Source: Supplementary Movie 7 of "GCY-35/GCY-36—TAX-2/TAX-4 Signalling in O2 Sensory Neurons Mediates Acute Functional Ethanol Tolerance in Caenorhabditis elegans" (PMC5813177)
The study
The authors track crawling of young adult C. elegans on agar with or without ethanol, and image calcium in sensory neurons, to test whether genes acting in the oxygen-sensing neurons URX, AQR and PQR affect how worms respond to ethanol over time.

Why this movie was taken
It is the ethanol-treated film of one strain, npr-1(ad609); gcy-35(ok769) double mutants carrying hkdEx1004, a transgene expressing gcy-35 cDNA from the gcy-32 promoter in URX, AQR and PQR. A companion film shows the same strain without ethanol. About 10 worms, kept off food for 30 min, were put on a bacteria-free plate with 500 mM ethanol. Single greyscale stereomicroscope view; no fluorescence is shown. The dark ring is filter paper soaked in copper sulphate to confine the worms (stated inner diameter 1.5 cm; it looks oval in the frames). White text labels strain and treatment. Recorded at 1 frame per second; playback is sped up 10 times. Recordings lasted 2 min, beginning 10 or 30 min into exposure; which one this is, is not stated. No scale bar or clock.

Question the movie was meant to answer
How do worms of this strain move on ethanol?

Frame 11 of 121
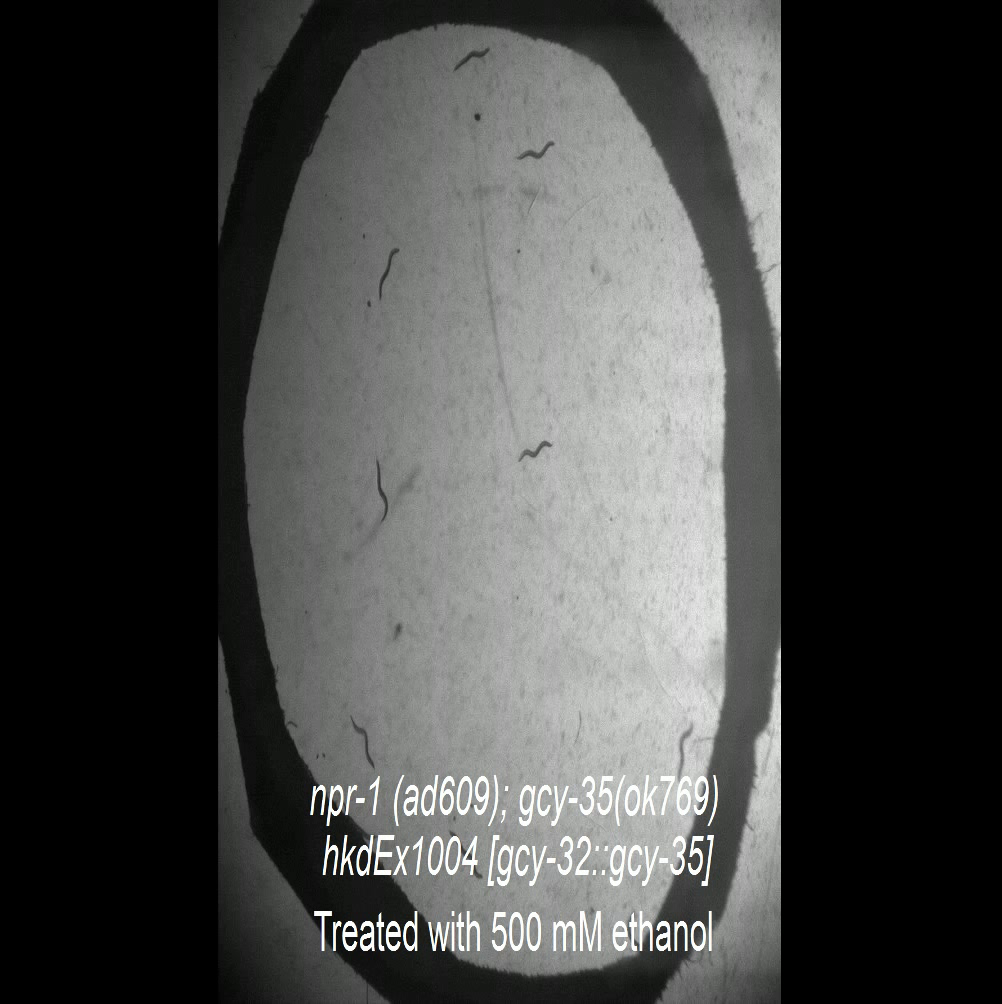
Each worm crawls by passing alternating dorsal and ventral bends along its body, as ventral-cord motor neurons contract muscle on one side and relax it on the other. In earlier work, ethanol depressed crawling largely by opening the SLO-1 potassium channel [PMC4158801], and NPR-1, a neuropeptide receptor, held back the development of tolerance [PMC2862703]. GCY-35 is part of an oxygen-sensing guanylate cyclase whose cGMP opens channels that excite URX, AQR and PQR [PMC5334569]. This strain lacks functional NPR-1 and has GCY-35 restored through a promoter active in those neurons, so the film probes whether their signalling shapes crawling on ethanol; that comparison needs the other strains and the untreated film.

The worms are already 10 or 30 minutes into exposure. Eight are discernible in the open, one mostly under the label, and they lie apart with no clumps, as might be expected without food. A further slender body, showing dark tips one body length apart, seems to lie along the upper-left paper edge, probably another worm resting against the copper. All in the open hold wavy postures; none is coiled, so their muscles still hold dorsal and ventral bends. Bends look deeper in some worms than others, but those lying along the oval's long axis look straighter, so image stretching may explain this. A held wave does not prove propulsion: sedated worms can keep their shape, so speed awaits later frames.

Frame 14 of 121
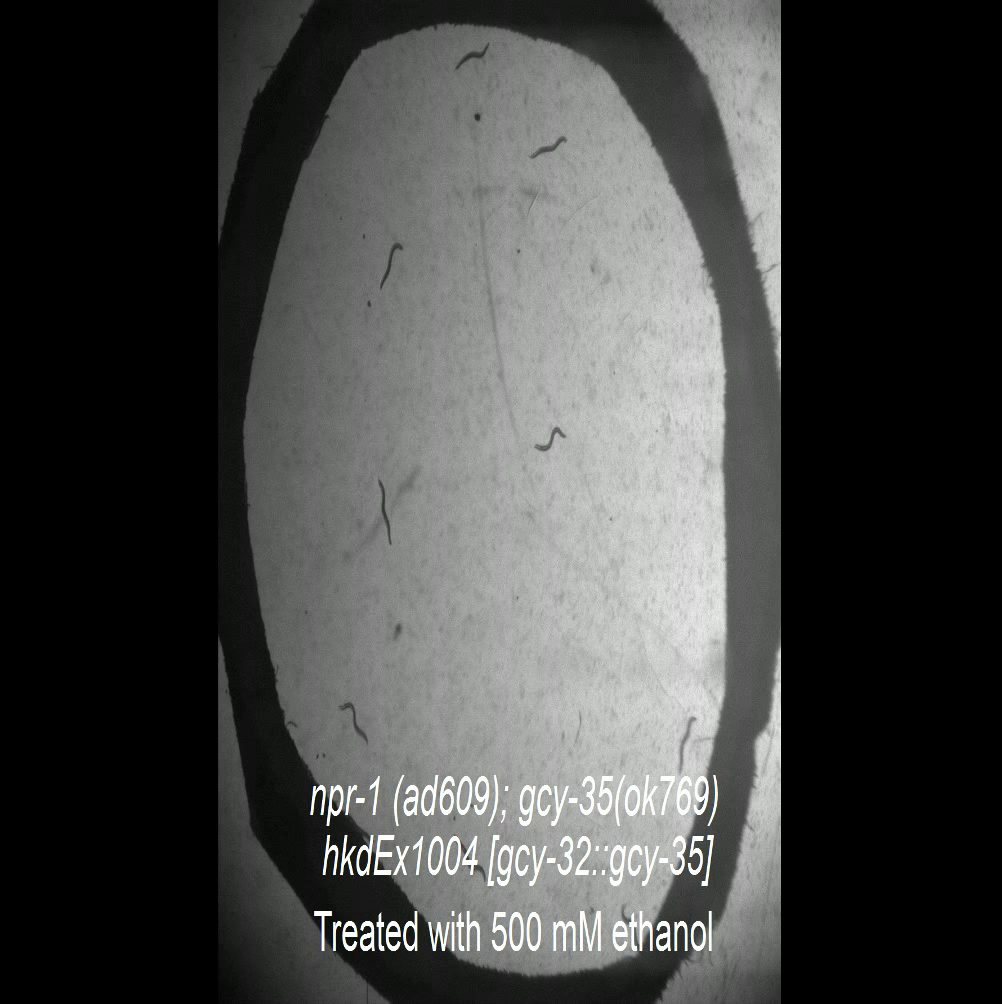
Most of these worms are propelling themselves, so the held waves of the last note were not just frozen postures. In about 3 seconds, if each frame is one recorded second, at least four worms move roughly a third to half a body length, while the one nearest the far rim of the ring changes its bends slightly but hardly travels. The motor circuit is therefore still passing contraction along the body in ethanol, with uneven output between animals.

The central worm turns a shallow, multi-bend wave into a deeper S as it shifts about half a body length; which end is its head is not yet clear, so this may be a reversal rather than an advance. The long worm to its left straightens while gliding along. Bend depth thus changes within one animal, so image stretching cannot explain all the earlier variation. The lower-left worm bends its leading end sharply, probably a head swing or the start of a turn. Whether ethanol has slowed them, or restored GCY-35 matters, needs the companion films.

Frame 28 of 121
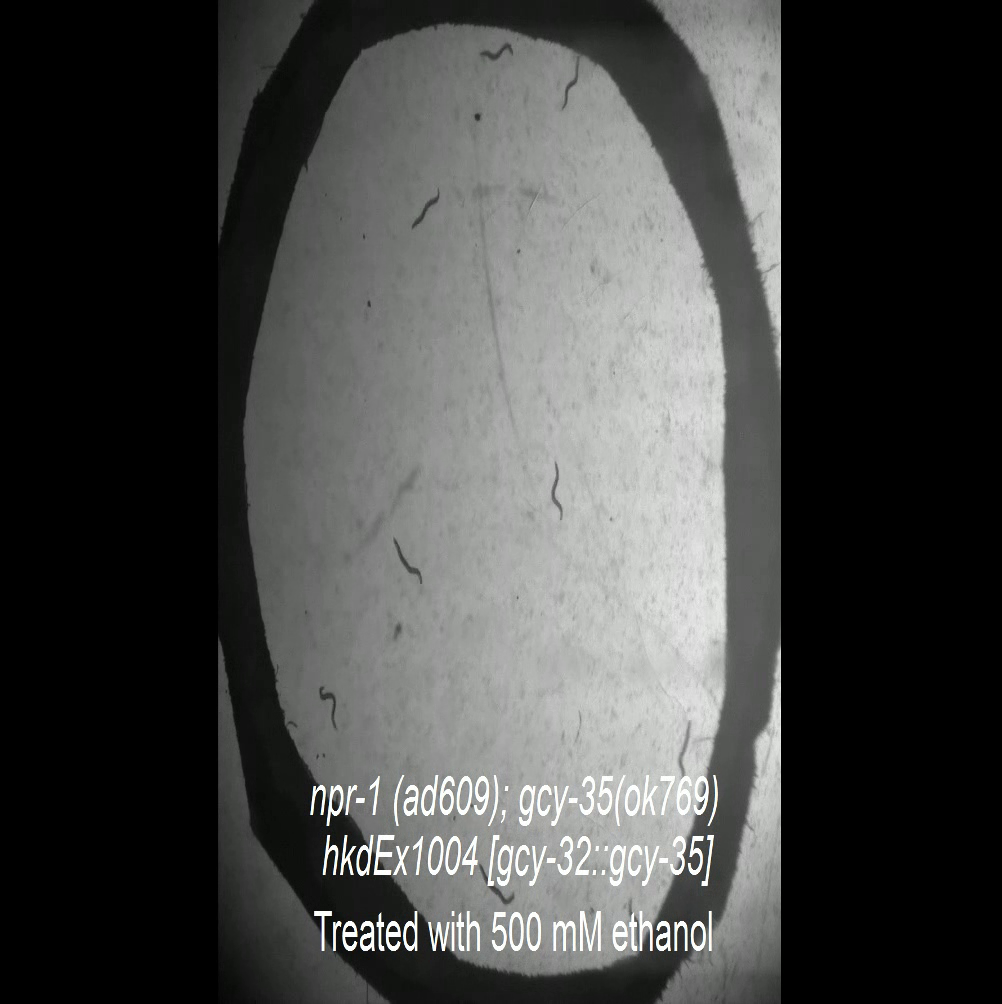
These ethanol-exposed worms can still steer as well as crawl, and they react to the copper ring. The lower-left worm runs head-first at about 0.2 mm/s until its head meets the paper edge, pauses about a second, then backs up roughly one body length in 4 seconds and begins to fold deeply. In other work ASH neurons respond to copper ions, which trigger backing within about 3 seconds [PMC2996360], so copper avoidance is the likely cause. The upper-right worm, after a short reversal in the open, runs until its head also reaches the rim. The central worm, far from the ring, bends the end that had been trailing through a sharp turn and crawls off with that end leading, so its first shift was probably a reversal: its circuit switches from backing through a turn to forward drive.

The two other travelling worms make about 0.08–0.1 mm/s if the ring is a stretched 1.5 cm circle. The companion untreated film of this strain, measured the same way, has a median near 0.2 mm/s, so these two are slow for the strain while the lower-left one is not. The worm near the far rim, earlier almost still, creeps along at about 0.06; the lower-right worm flexes with little net travel.

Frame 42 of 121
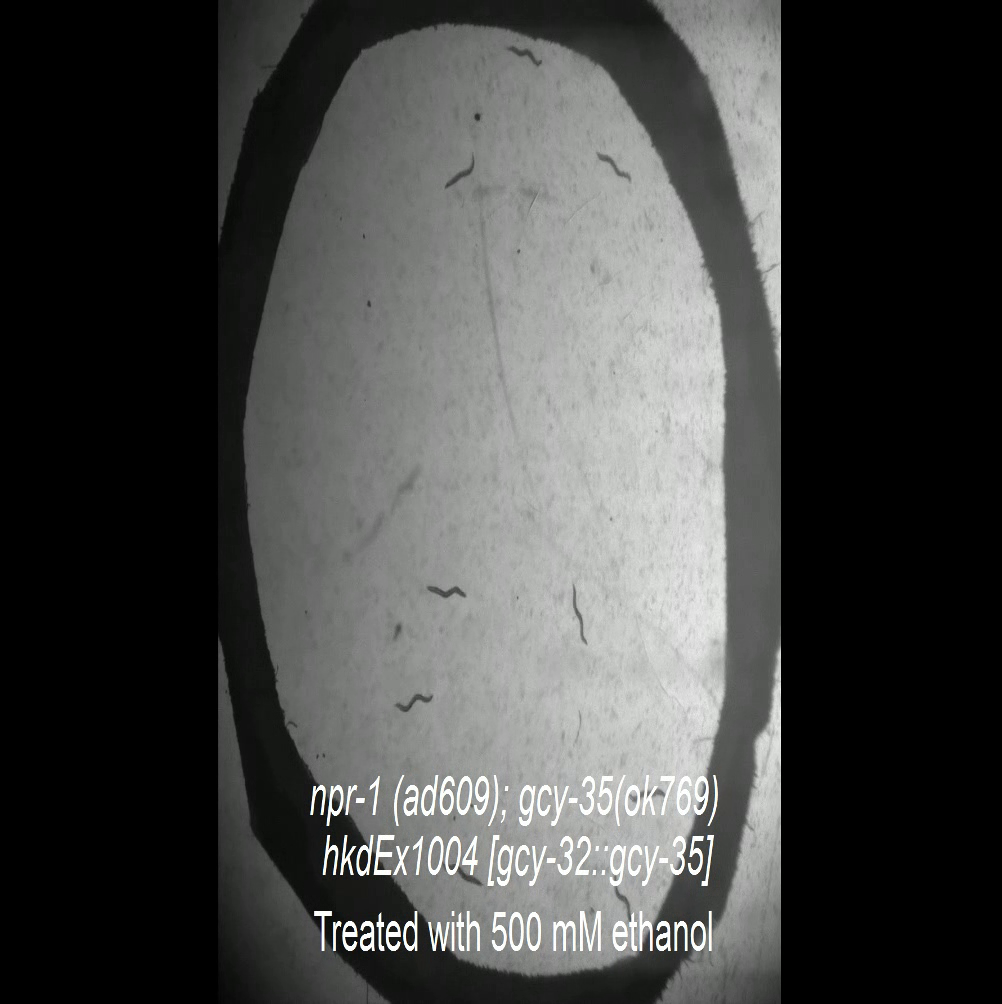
Several of these ethanol-exposed worms can still execute a full omega-like turn, which demands nearly maximal contraction along one side. The lower-left worm ends its reversal by folding until its head nearly meets its tail, opens out within about 3 seconds and crawls inward from the copper ring. The upper-right worm backs off the rim, folds sharply and runs the other way, and a worm near the bottom ring curls tightly and uncurls. Reversal, omega turn, then a new run is the worm's standard escape sequence [PMC5030097], and two worms start it with the head at the copper, which fits avoidance, though worms off food also turn spontaneously. In other work, SMD and RIV motor neurons shape such bends; here that is inferred.

Propulsion stays uneven. After its turn the lower-left worm makes about 0.2 mm/s, allowing for image stretch, and the central worm about 0.15, while the top worm manages roughly 0.06. Only the fastest matches the untreated strain. The lower-right worm, earlier flexing in place, now travels and turns, and a ninth worm in the open is clear near the bottom ring.

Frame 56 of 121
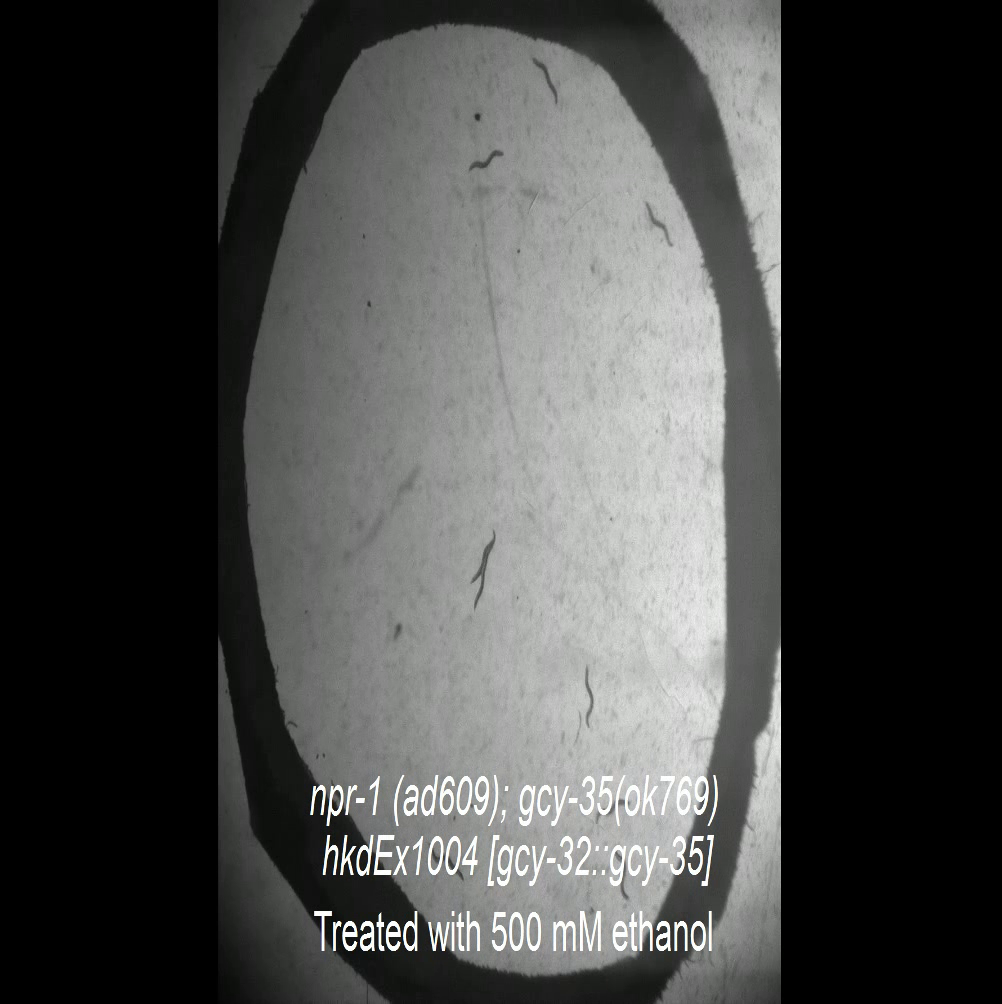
These ethanol-exposed worms now mostly sustain forward runs, and differences in speed bring two of them together. The former lower-left worm holds about 0.2 mm/s after stretch correction, so its earlier speed was no brief burst after its turn. The worm that began just left of the central one, making near 0.09 mm/s, curves onto a similar heading before contact and is caught from behind. By the end, they lie partly overlapped, neither having visibly reversed. The originally central worm is not involved; it keeps running toward the lower right.

In other work, npr-1 loss favours aggregation, mainly on food [PMC5334569], with input from oxygen-sensing neurons through the RMG hub. Restored GCY-35 could support that drive, but one catch-up may be chance. The lack of reversal is compatible with reduced avoidance, sensory blunting by ethanol, or gentle contact too weak to trigger escape.

The upper-right worm makes about 0.12 mm/s, but the top worm remains near 0.06 as it gradually swings inward from the copper ring, so uneven propulsion persists.

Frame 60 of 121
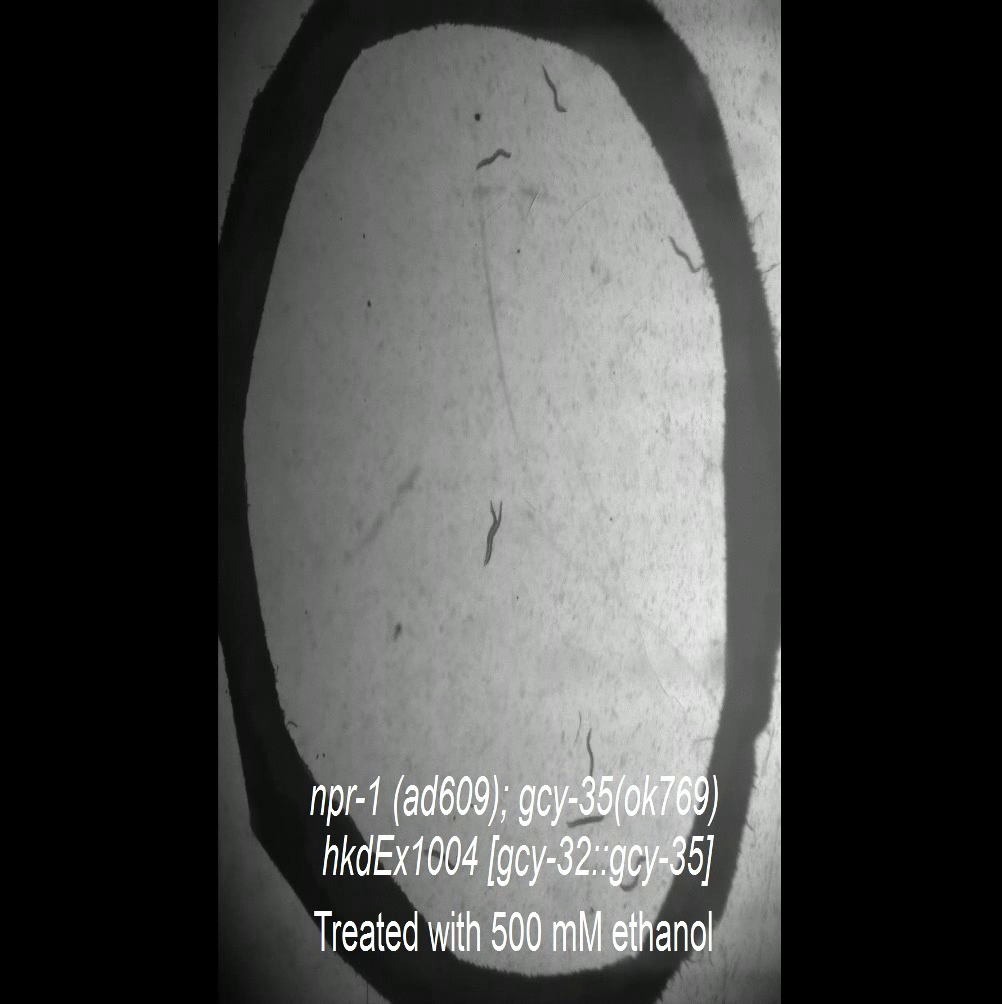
The pair now crawls forward as a unit: the faster worm draws level, then seems to slow to its partner's pace instead of passing. They lie side by side with heads parting only at the tips, and advance together at about 0.1 mm/s after stretch correction. At its earlier speed the chaser should have begun to pull ahead. Touch and oxygen-sensing input may favour staying together in this npr-1 background, but in other work the water film around worms also pulls touching bodies together. A few seconds of contact cannot separate these, and still shows no visible reversal.

The worm that began in the centre runs toward the bottom ring at nearly 0.2 mm/s, so fast crawling on ethanol is not limited to one animal. The upper-right worm reaches the copper rim with its leading end bent along it; whether it withdraws is not yet visible. The travelling worms' unusually large first step probably reflects uneven frame timing rather than a shared sprint, so single-second speeds are unreliable.

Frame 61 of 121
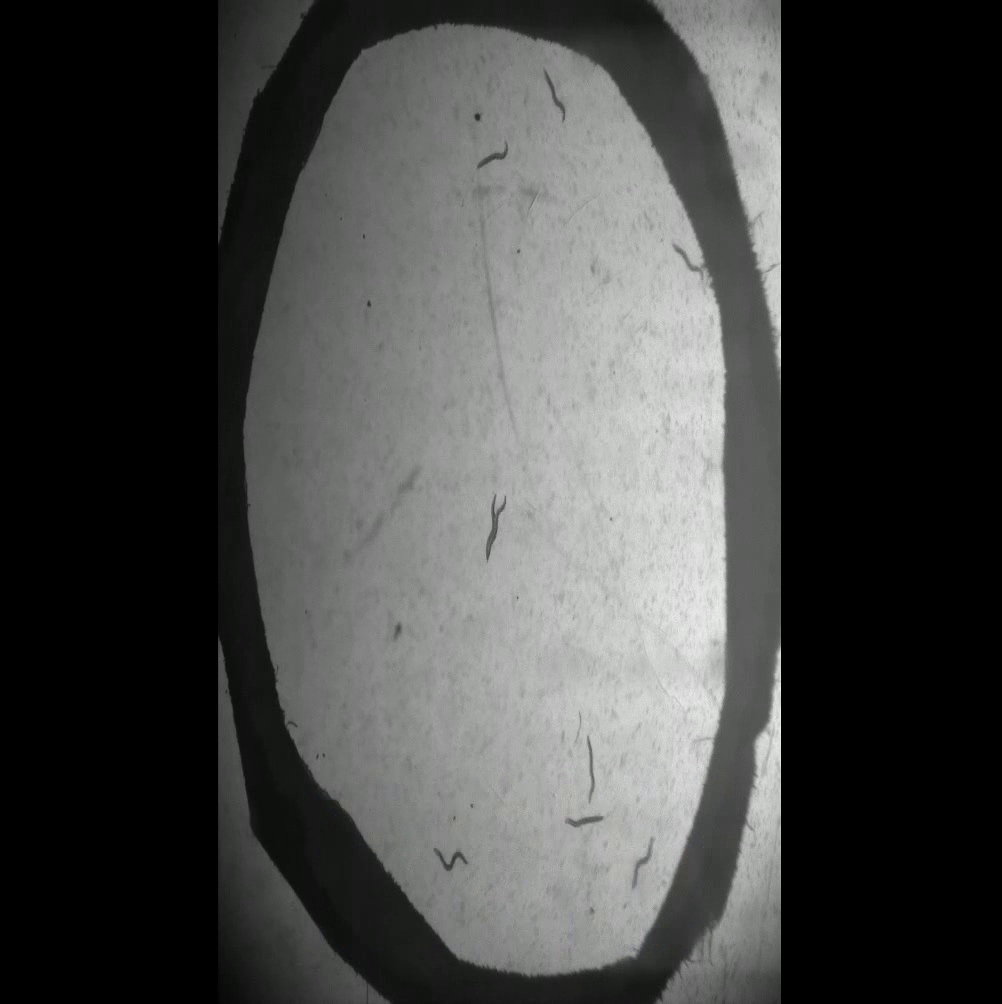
These ethanol-exposed worms keep crawling with no change in state over this second. The disappearing label now exposes nine bodies, counting the pair as two, and none is paralysed in a coil. The pair still moves forward together at about 0.1 mm/s while the two heads splay a little further apart. Each worm therefore probably still steers its own head, with contact along the trunks enough to hold them together, whether by capillary film or social drive.

The upper-right worm draws its rear toward the copper while its front stays bent along the rim, so it shows no withdrawal yet. The second worm from the top and the one lying crosswise near the bottom each bend one end sharply while the rest hardly travels, probably head swings without strong propulsion. The worm just above the crosswise one advances toward it without touching. Near the lower-left ring, a worm holds deep bends, but the label hid too much of it earlier to judge its speed.

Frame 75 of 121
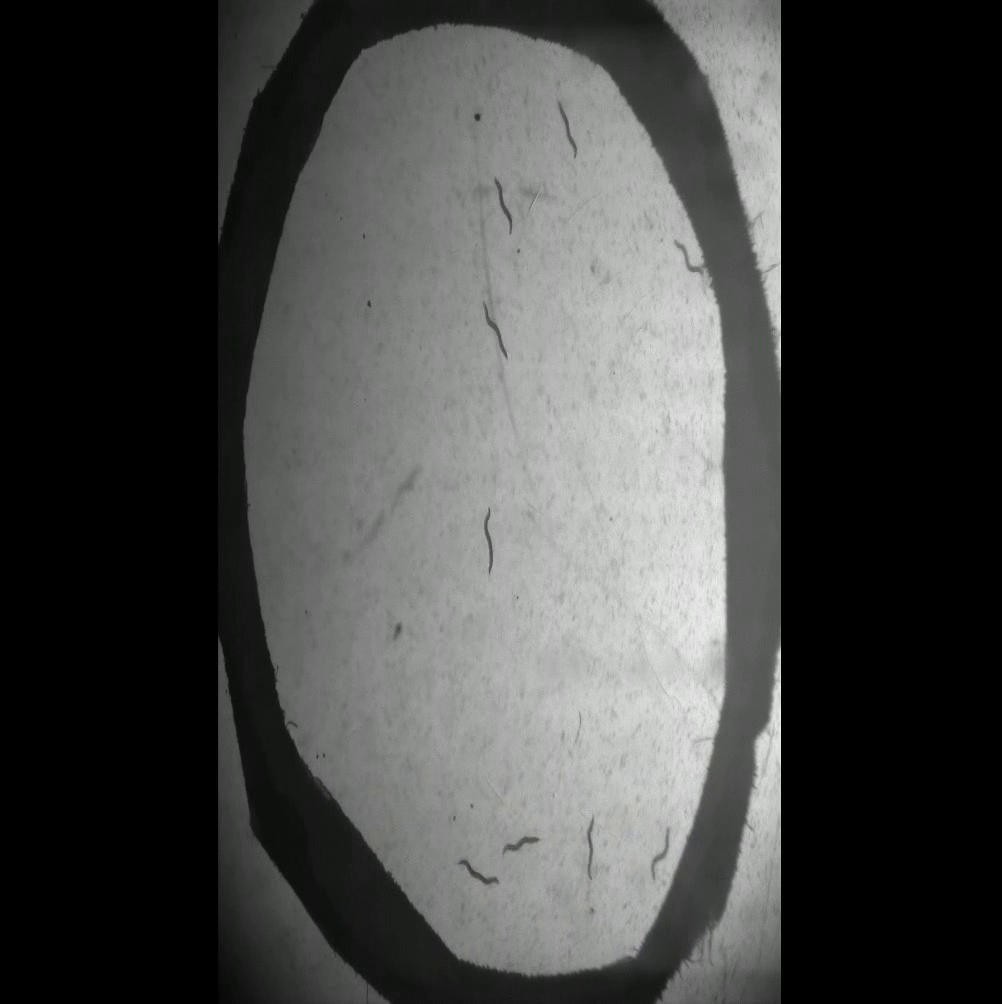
The pair separates because the faster worm slides on past its partner; the slower one then backs up as the other's tail clears its head. They touched for roughly 11 seconds in all and did not stay together, which argues against a strong social or capillary hold. The reversal covers about 0.6 mm in 3 seconds and ends in a deep head bend before the worm creeps forward again at about 0.06 mm/s; it is the pair's first visible reversal. Touch near the head may have driven it through command neurons such as AVA, but spontaneous reversal is also common off food. The leader returns to about 0.2 mm/s, so company rather than fatigue or sedation probably slowed it.

Turning remains strong. The worm near the lower-left ring, which had curled once before, curls into a loop and opens into a travelling wave within about 7 seconds, and the second worm from the top folds, then runs inward. At the lower right, a worm meets the copper and backs off within roughly 3 seconds, strengthening the case for working avoidance. Yet the upper-right worm stays at the rim throughout, and the top worm still makes only about 0.05 mm/s. At the lower-left paper edge a bent tip emerges and withdraws, probably another worm lying against the copper.

